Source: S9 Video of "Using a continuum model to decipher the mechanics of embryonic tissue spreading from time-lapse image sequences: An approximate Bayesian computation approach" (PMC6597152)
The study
The authors cut animal cap ectoderm explants of different sizes from Xenopus laevis embryos (about stage 10), culture them on fibronectin, film them from above, and fit a 2D continuum mechanical model to each recording.

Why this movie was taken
It compares recording and simulation for Explant #1 (smallest size group, initial area 0.14 mm²), using the parameter set with the smallest error found for this same explant. Left: brightfield stereoscope image of the pigmented apical surface of the epithelial layer; pale yellow dots are the experimental edge, the solid dark red curve is the simulated edge. Right: colour map of the absolute difference between experimental and computed density ratios (each between the given time and 25 min later), pale yellow 0, dark high. Boundary error D and density ratios error P are printed below. Images every 5 min; clock 0 to 570 min. Scale bar 500 µm.

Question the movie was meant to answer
How do the explant's outline and surface change over time, and how closely does the simulation match them?

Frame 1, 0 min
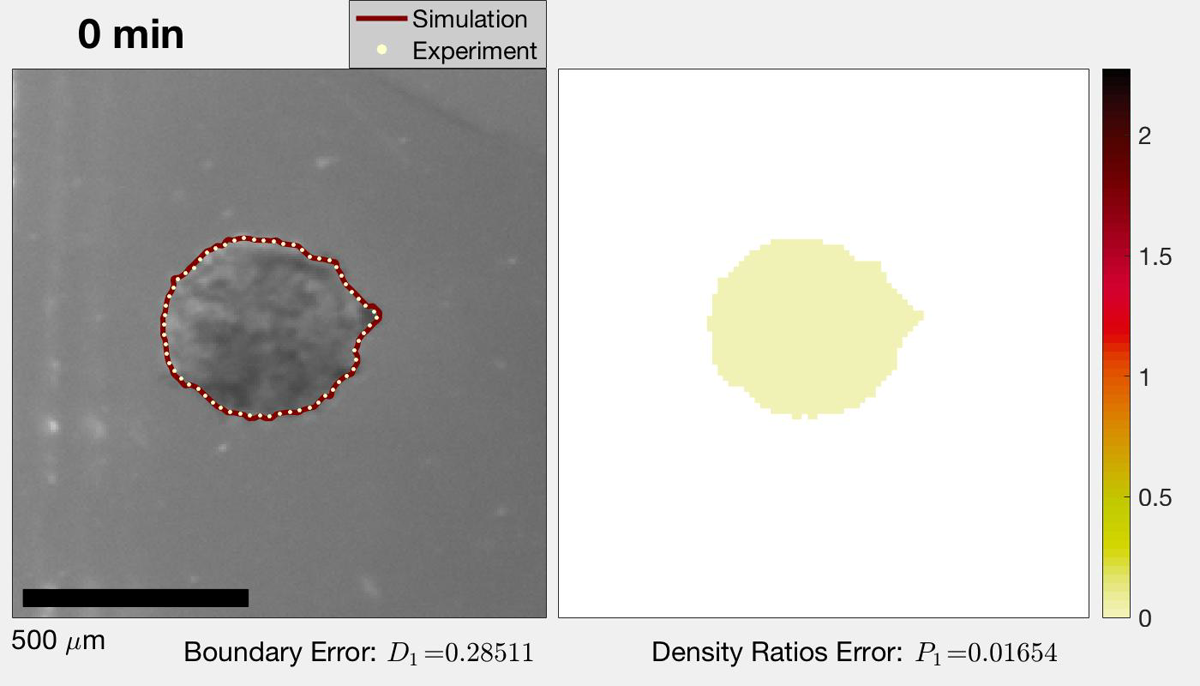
The explant is a small patch of blastocoel roof from a gastrula, a composite of two tissues. A pigmented epithelium, its cells joined by tight and adherens junctions, forms the upper surface seen here, and deep ectodermal cells lie beneath it, out of view. In the embryo this ectoderm thins and spreads by epiboly: two to four tiers of deep cells intercalate into one without entering the epithelium, whose cells flatten from cuboidal to squamous (PMC4865533). On fibronectin, other work shows that deep cells bind through integrins such as α5β1, and cells at the margin extend lamellipodia that pull outward while cell-cell adhesion carries tension inward. The explant will probably spread by the same flattening and rearrangement, with the epithelium carried along. The model reduces this to edge traction, tissue elasticity and drag from substrate adhesion, and asks whether those terms reproduce both the outline and the local density changes.

At 0 min the tissue is still compact, about 400–470 µm across and roughly round, with one pointed corner that is probably left from cutting. Its mottled surface reflects uneven pigment across the apical surface, the texture from which density changes can be estimated. No spread apron is resolved around it. The simulated edge matches the real one because it starts from that outline, and the near-zero density difference covers only the first 25 min, so neither yet tests the model.

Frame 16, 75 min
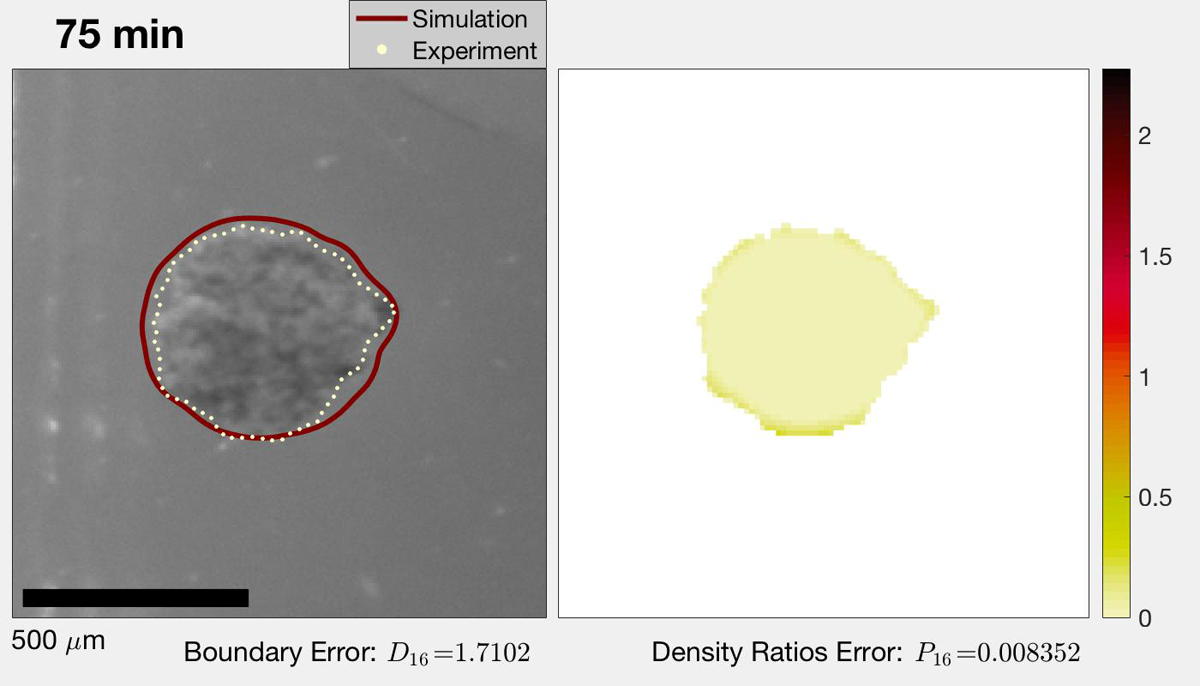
The explant has begun to spread, probably because marginal deep cells have attached to fibronectin and pull outward while the cells behind them flatten. Its span grows from about 480 × 400 to 530 × 475 µm, roughly 30% more area. The pigment mottling stays continuous, so the epithelium is stretching as one sheet rather than tearing, though individual cells are not resolved.

Spreading is uneven. One margin, a quarter-turn from the pointed corner, advances about 50 µm, while the opposite and rear margins advance only 20–30 µm. The flank between the corner and the fast margin lags, becoming slightly concave. Local differences in attachment or deep-cell coverage could explain this.

The simulated edge moves out too quickly at first: D rises to 1.34 by 10 min and 1.74 by 25 min, then holds near 1.6–1.7. Real cells probably need time to attach and build traction, whereas the model seems to pull almost at once. Density errors stay small, mostly along the fast margin, where the real edge has caught up with the simulated one.

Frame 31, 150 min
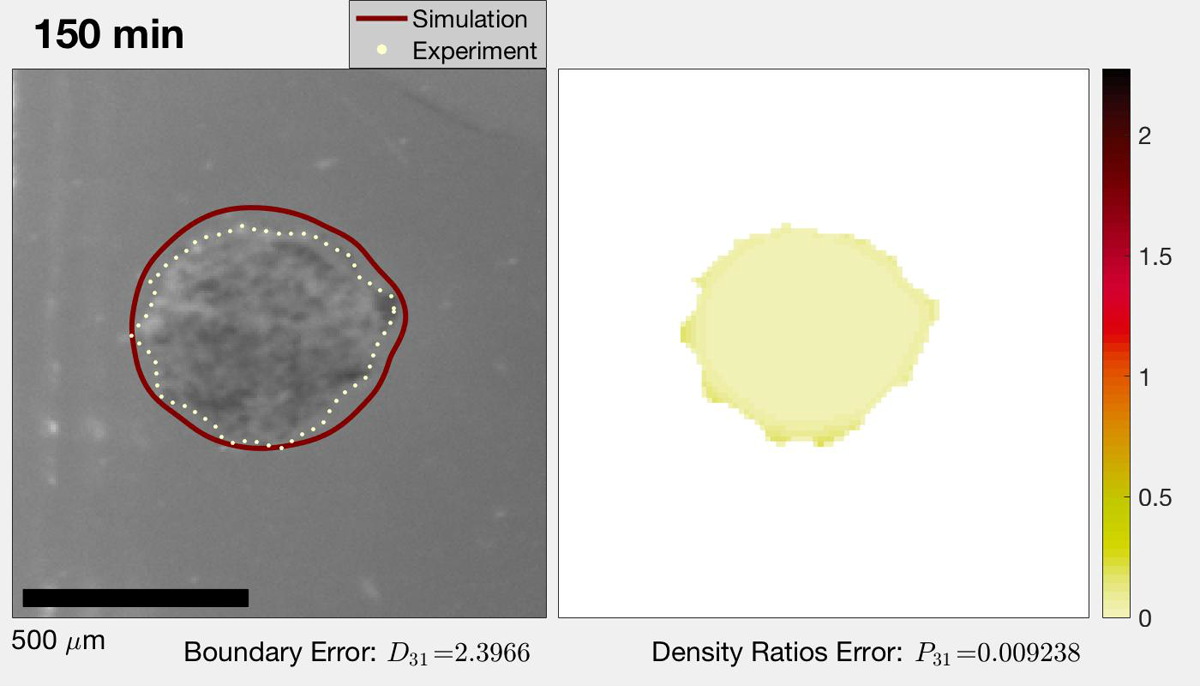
The explant keeps spreading, but about half as fast as before, and its margin gains ground unevenly, so traction is probably stronger where some marginal cells have a good hold on fibronectin. Area grows roughly 10%, and the pigment pattern inside expands by about the same amount, so the slowdown affects the whole sheet and the stretch is shared through it. Most margins add 10–20 µm, the one across from the early fast margin hardly moves, and the lagging flank partly fills in, so the corner looks blunter.

Opposite the pointed corner the traced edge pushes out a narrow point of 40–50 µm, clear by 110 min, while tissue on either side of it advances only about 10–15 µm. The point ends at a small bright spot just outside the sheet, so it may be one protruding or loose cell rather than a broad bulge of tissue.

The simulated tissue instead advances about 20–25 µm nearly all round, and D rises from 1.71 to 2.40, mostly after 100 min. A late start alone, as suggested earlier, should not widen the gap again; patchy attachment or stronger resistance within the tissue could. P rises only slightly (0.0084 to 0.0092), with its errors along the edge; interior density differences stay near zero over each 25 min.

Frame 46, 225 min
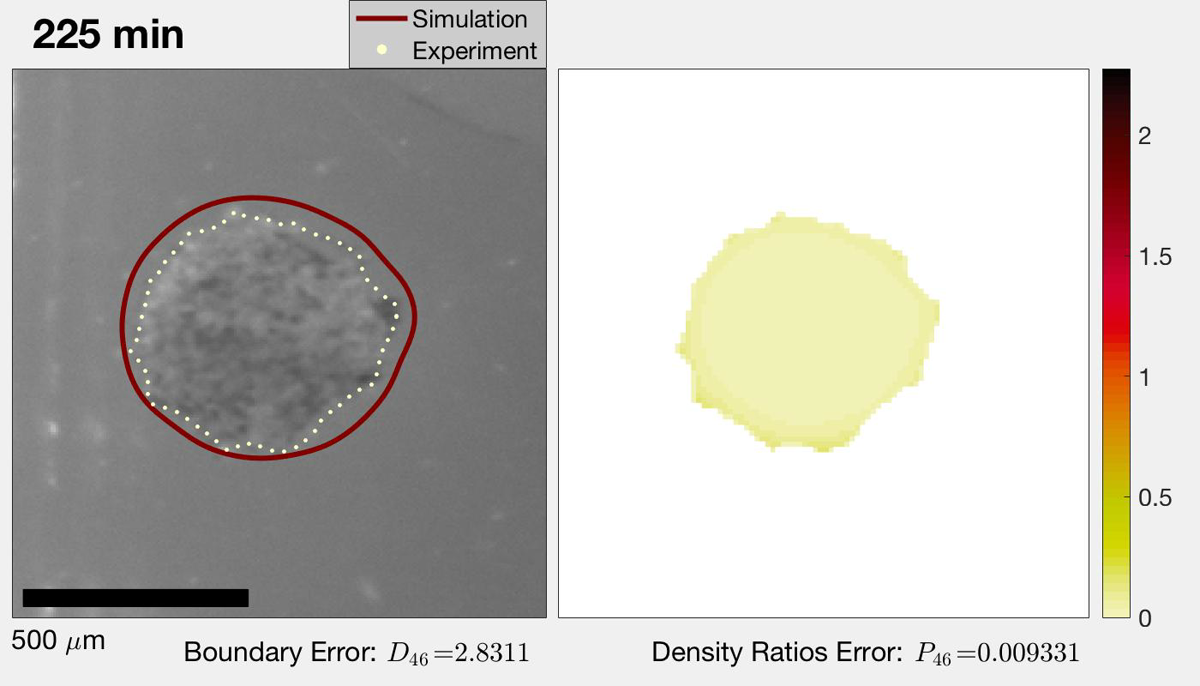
The explant keeps spreading slowly, and the active part of its margin has shifted, so cells' grip on fibronectin probably changes over time rather than being fixed by where they first attached. The margin that had stalled, across from the early fast one, now advances about 25 µm, mostly by 200 min, while the early fast margin adds only about 10 µm. The narrow point opposite the corner gains nothing and slips back slightly, but tissue beside it, toward the early fast margin, advances about 25–30 µm, consistent with neighbours being drawn out by cell-cell adhesion or making their own attachments. Area again grows by little more than 10%, with the mottling unbroken.

The corner moves only about 10 µm and remains darkly pigmented, perhaps because tissue there is thicker or less stretched.

The simulated tissue still advances about 20–25 µm all round. It now encloses the real one almost everywhere, and D climbs to 2.83 despite a brief dip around 200–210 min. P stays near 0.0093–0.0095 even though the outlines are drifting apart. At this pace the real sheet stretches only 3–4% in 25 min, so such short density comparisons leave little to disagree about.

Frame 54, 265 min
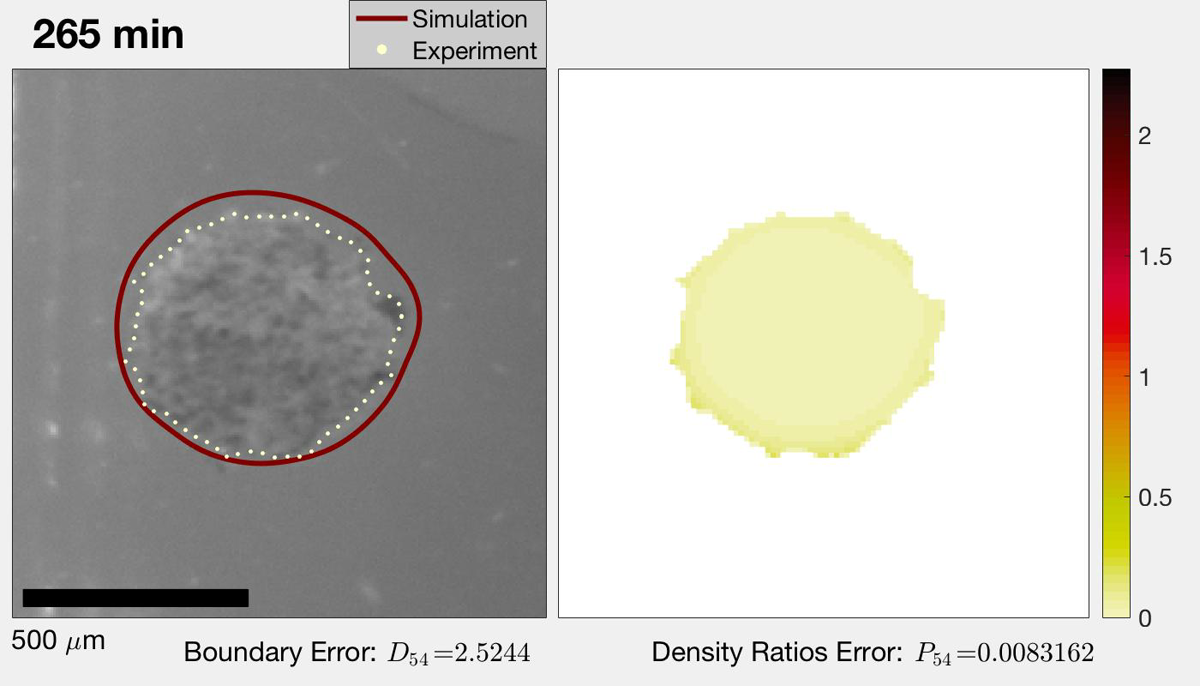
The explant has begun to speed up: its area grows about 12% in 40 min, roughly twice the earlier pace, and the pigment pattern inside expands almost as much, so the whole sheet is yielding faster. The laggard stretches gain most, so slow regions were probably delayed or weakly attached rather than unable to spread. The flank between the corner and the early fast margin, straight to slightly concave until now, bulges outward by about 30–35 µm, mostly after 240 min. Cells there may finally have gained traction, or advancing neighbours may be drawing them out. Most other margins add 10–25 µm, including a small bulge on the side opposite the corner, while part of the margin across from the early fast one stalls again. The mottling stays unbroken.

The dark corner advances only about 10 µm. As the shoulder on its other side widens, a notch sharpens between them, suggesting locally poor spreading or high tension.

The simulated edge keeps moving evenly, about 10–13 µm. D peaks at 2.97 at 235 min, then falls to 2.52, and P falls from 0.0093 to 0.0083, so the real outline has begun to catch up, although a gap of about 50 µm remains at the stalled margin.

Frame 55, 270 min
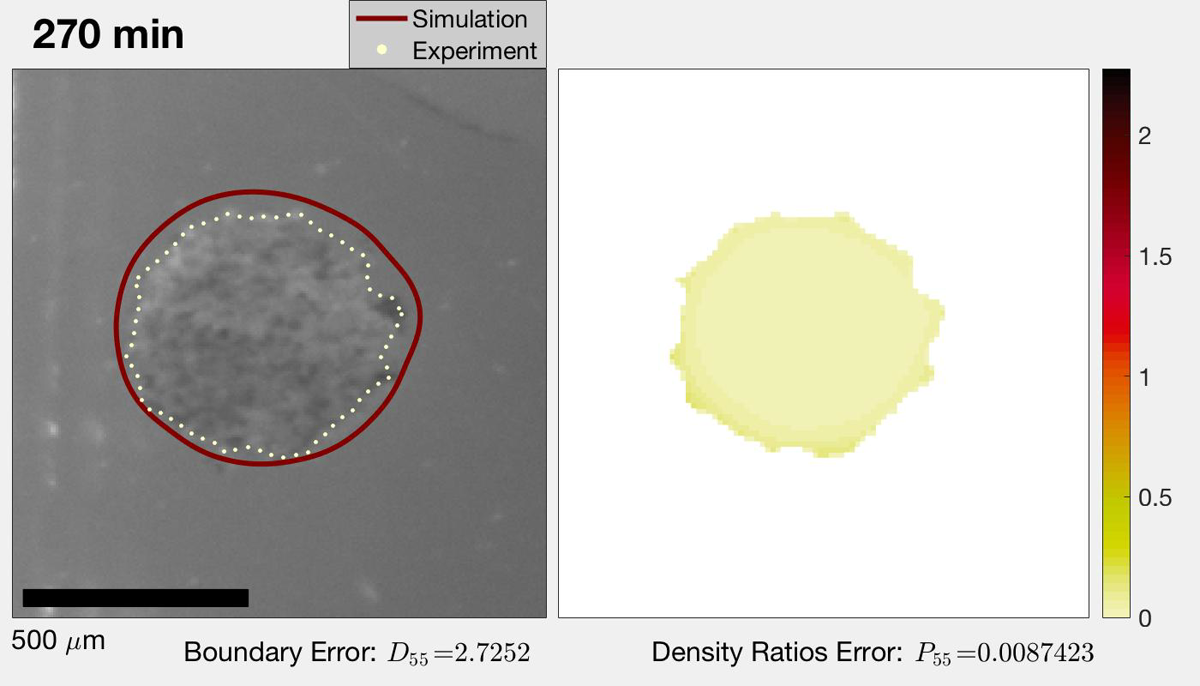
The explant shows no real change of behaviour in these 5 min. The pigment pattern across the sheet keeps expanding, by about 1%, as expected if marginal traction and tissue stretching simply continue. The traced margin nevertheless shrinks by about 2% in area and steps inward by 10–20 µm on the flank beside the dark corner, toward the early fast margin, and by about 10 µm along part of the early fast margin. The recording dims abruptly between these two images and the margin there is pale and faint, so this is more likely mistracing than cells losing their hold on fibronectin; a real recoil under tension should have slackened the sheet behind it. The dark corner and the notch on its other side keep their places, and the mottling is unbroken.

The simulated edge hardly moves, so the rise in D to 2.73 and the small rise in P to 0.0087 come from the real outline as traced and do not show the tissue falling behind again.

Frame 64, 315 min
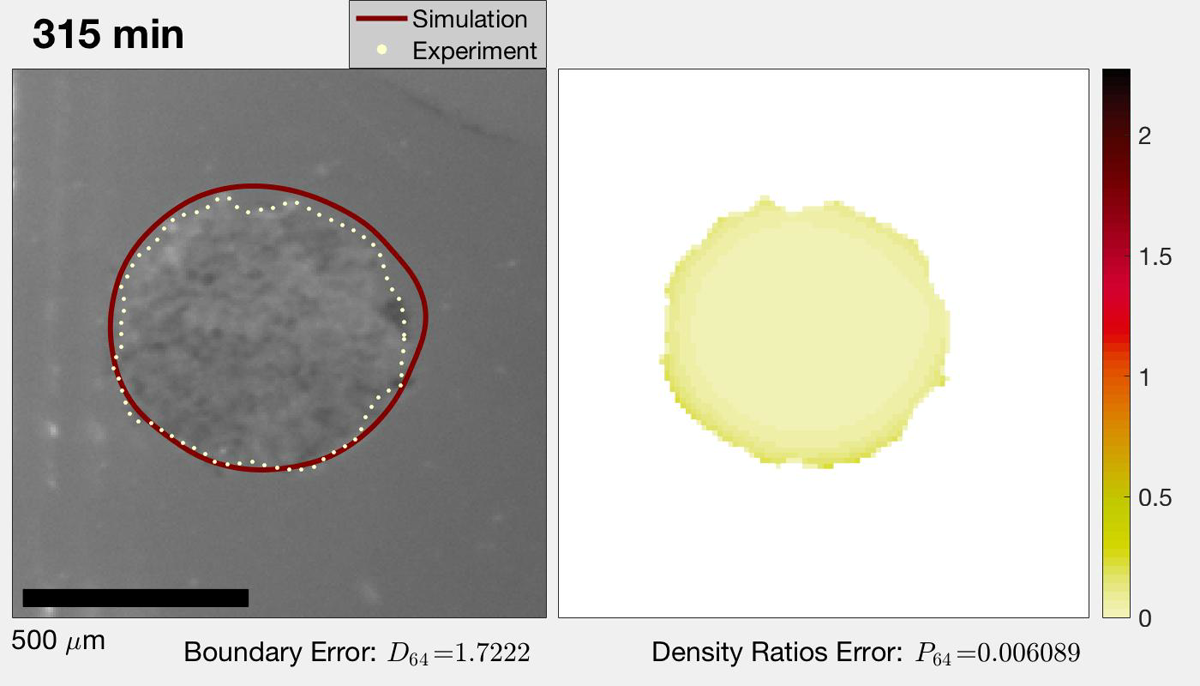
The explant has sped up further and is now spreading along almost its whole margin, probably because cells around most of the edge now have a working grip on fibronectin. Its area grows by nearly 25% in 45 min, with the mean radius increasing about 40 µm per hour, some four times the pace between 75 and 225 min. The pigment pattern inside expands too, by roughly 13–18%, so the acceleration belongs to the whole sheet, although the outline gains more than the pigmented surface behind it. The early fast margin and the side opposite the corner each advance about 30–35 µm, and the stalled margin resumes unevenly, by 10–35 µm. The dark corner moves less than most. The notch beside it persists to about 290 min, then fills by 30–40 µm, perhaps as cells on both sides draw the sheet across. The mottling stays unbroken.

The simulated edge creeps only about 13 µm, its usual pace, so it is the real tissue that has changed: it catches up and locally passes the model. D falls to 1.72 and P to 0.0061. Real cells may rearrange to relieve the sheet's resistance, or pull harder.

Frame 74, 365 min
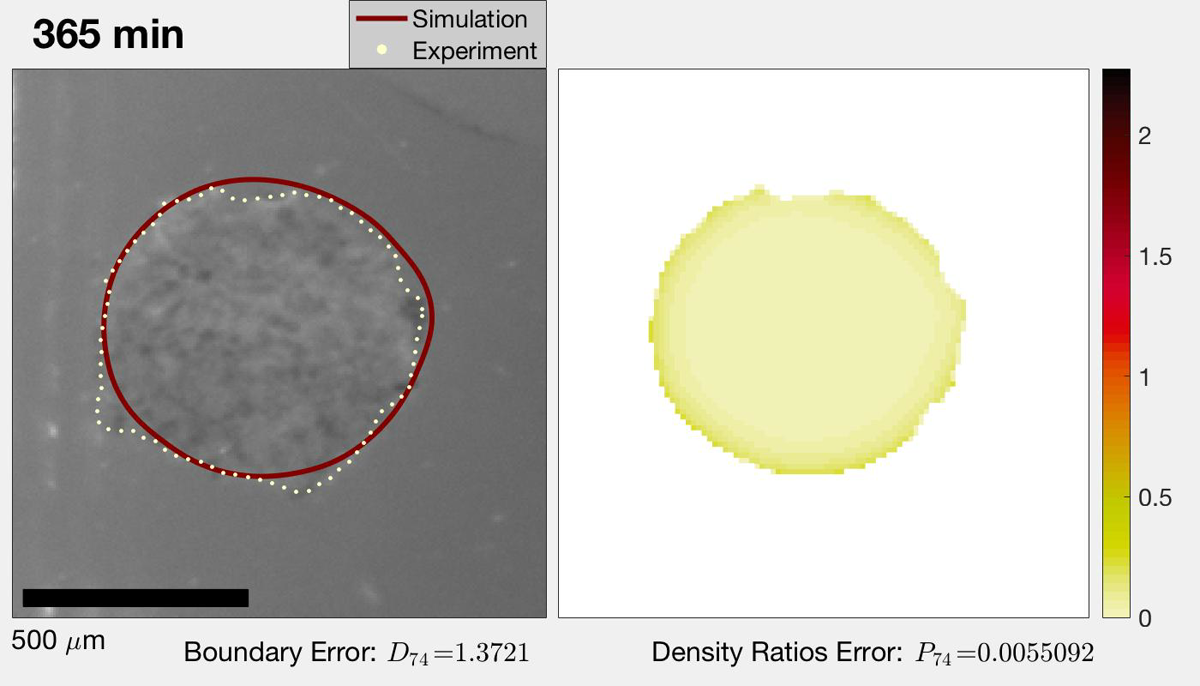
The explant keeps spreading at about its recent pace, and even the dark corner now gives way. After barely moving for hours, it advances about 35–40 µm, mostly after 325 min, so it was slow rather than permanently anchored. Its pigment stays dark, so any thickening there probably persists. The concave flank toward the early fast margin holds its indentation to about 355 min and then partly fills, while the margin across from the early fast one stays slightly indented. Area grows roughly 20–25%, and the pigment pattern inside expands by 16–18%, so the edge still gains somewhat more than the epithelium behind it.

Two lobes also push out steadily: one about 70 µm, between the early fast margin and the side opposite the corner, and one about 50 µm on the early fast margin. Both are mostly pale but carry a dark pigment clump, so some pigmented cells or fragments go out with them; whether deep cells lead is not clear. The first lobe's tip ends at a fixed bright spot on the dish, so its traced length may be exaggerated.

The simulated edge creeps only about 15 µm. D rises to 1.83 at 325 min, falls to 1.36 by 355 min, then levels off: the general gap closes, but a smooth model edge misses the lobes. P falls slightly, to 0.0055.

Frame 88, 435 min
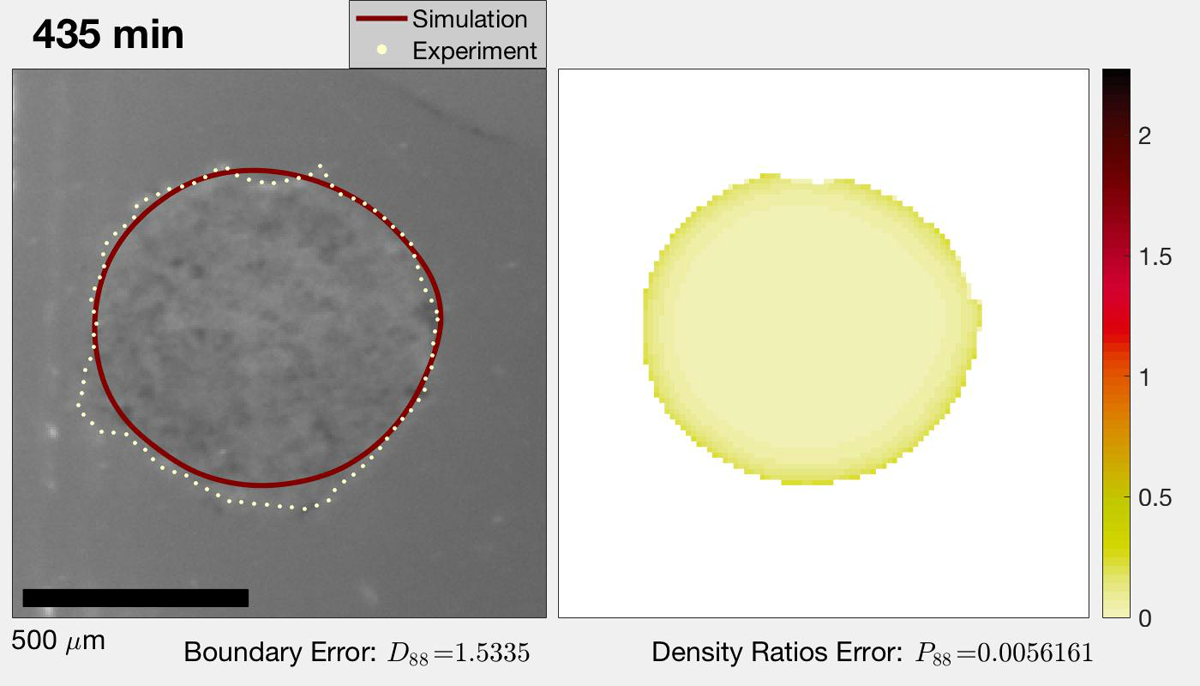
The explant keeps spreading, at a similar or slightly slower pace, and the tissue between its leading points is now catching up. Its area grows by 20–25% in 70 min, and the pigment pattern inside expands by about 20%, so the epithelium is stretching nearly in step with the outline. On the early fast margin the lobe tip advances about 35–40 µm, while the edge between it and the neighbouring lobe fills in by up to about 55 µm, mostly by 400 min, forming a broad apron. Neighbours may be pulled along by cell-cell adhesion or gain their own traction. The apron is mostly pale, but dark pigment clumps sit at its outer edge, so it is probably not deep cells alone; strongly thinned epithelium would fit. The indented margin and dark corner also advance about 30–35 µm, while the outer lobe's tip gains little.

The simulated edge moves only 20–25 µm, so the mismatch has largely reversed: real tissue now leads around the apron and much of the side opposite the corner. D dips to 1.29 at 390 min, then rises to 1.53. P stays near 0.0056, but the density map covers only where tissue and model overlap, so it does not test the apron.

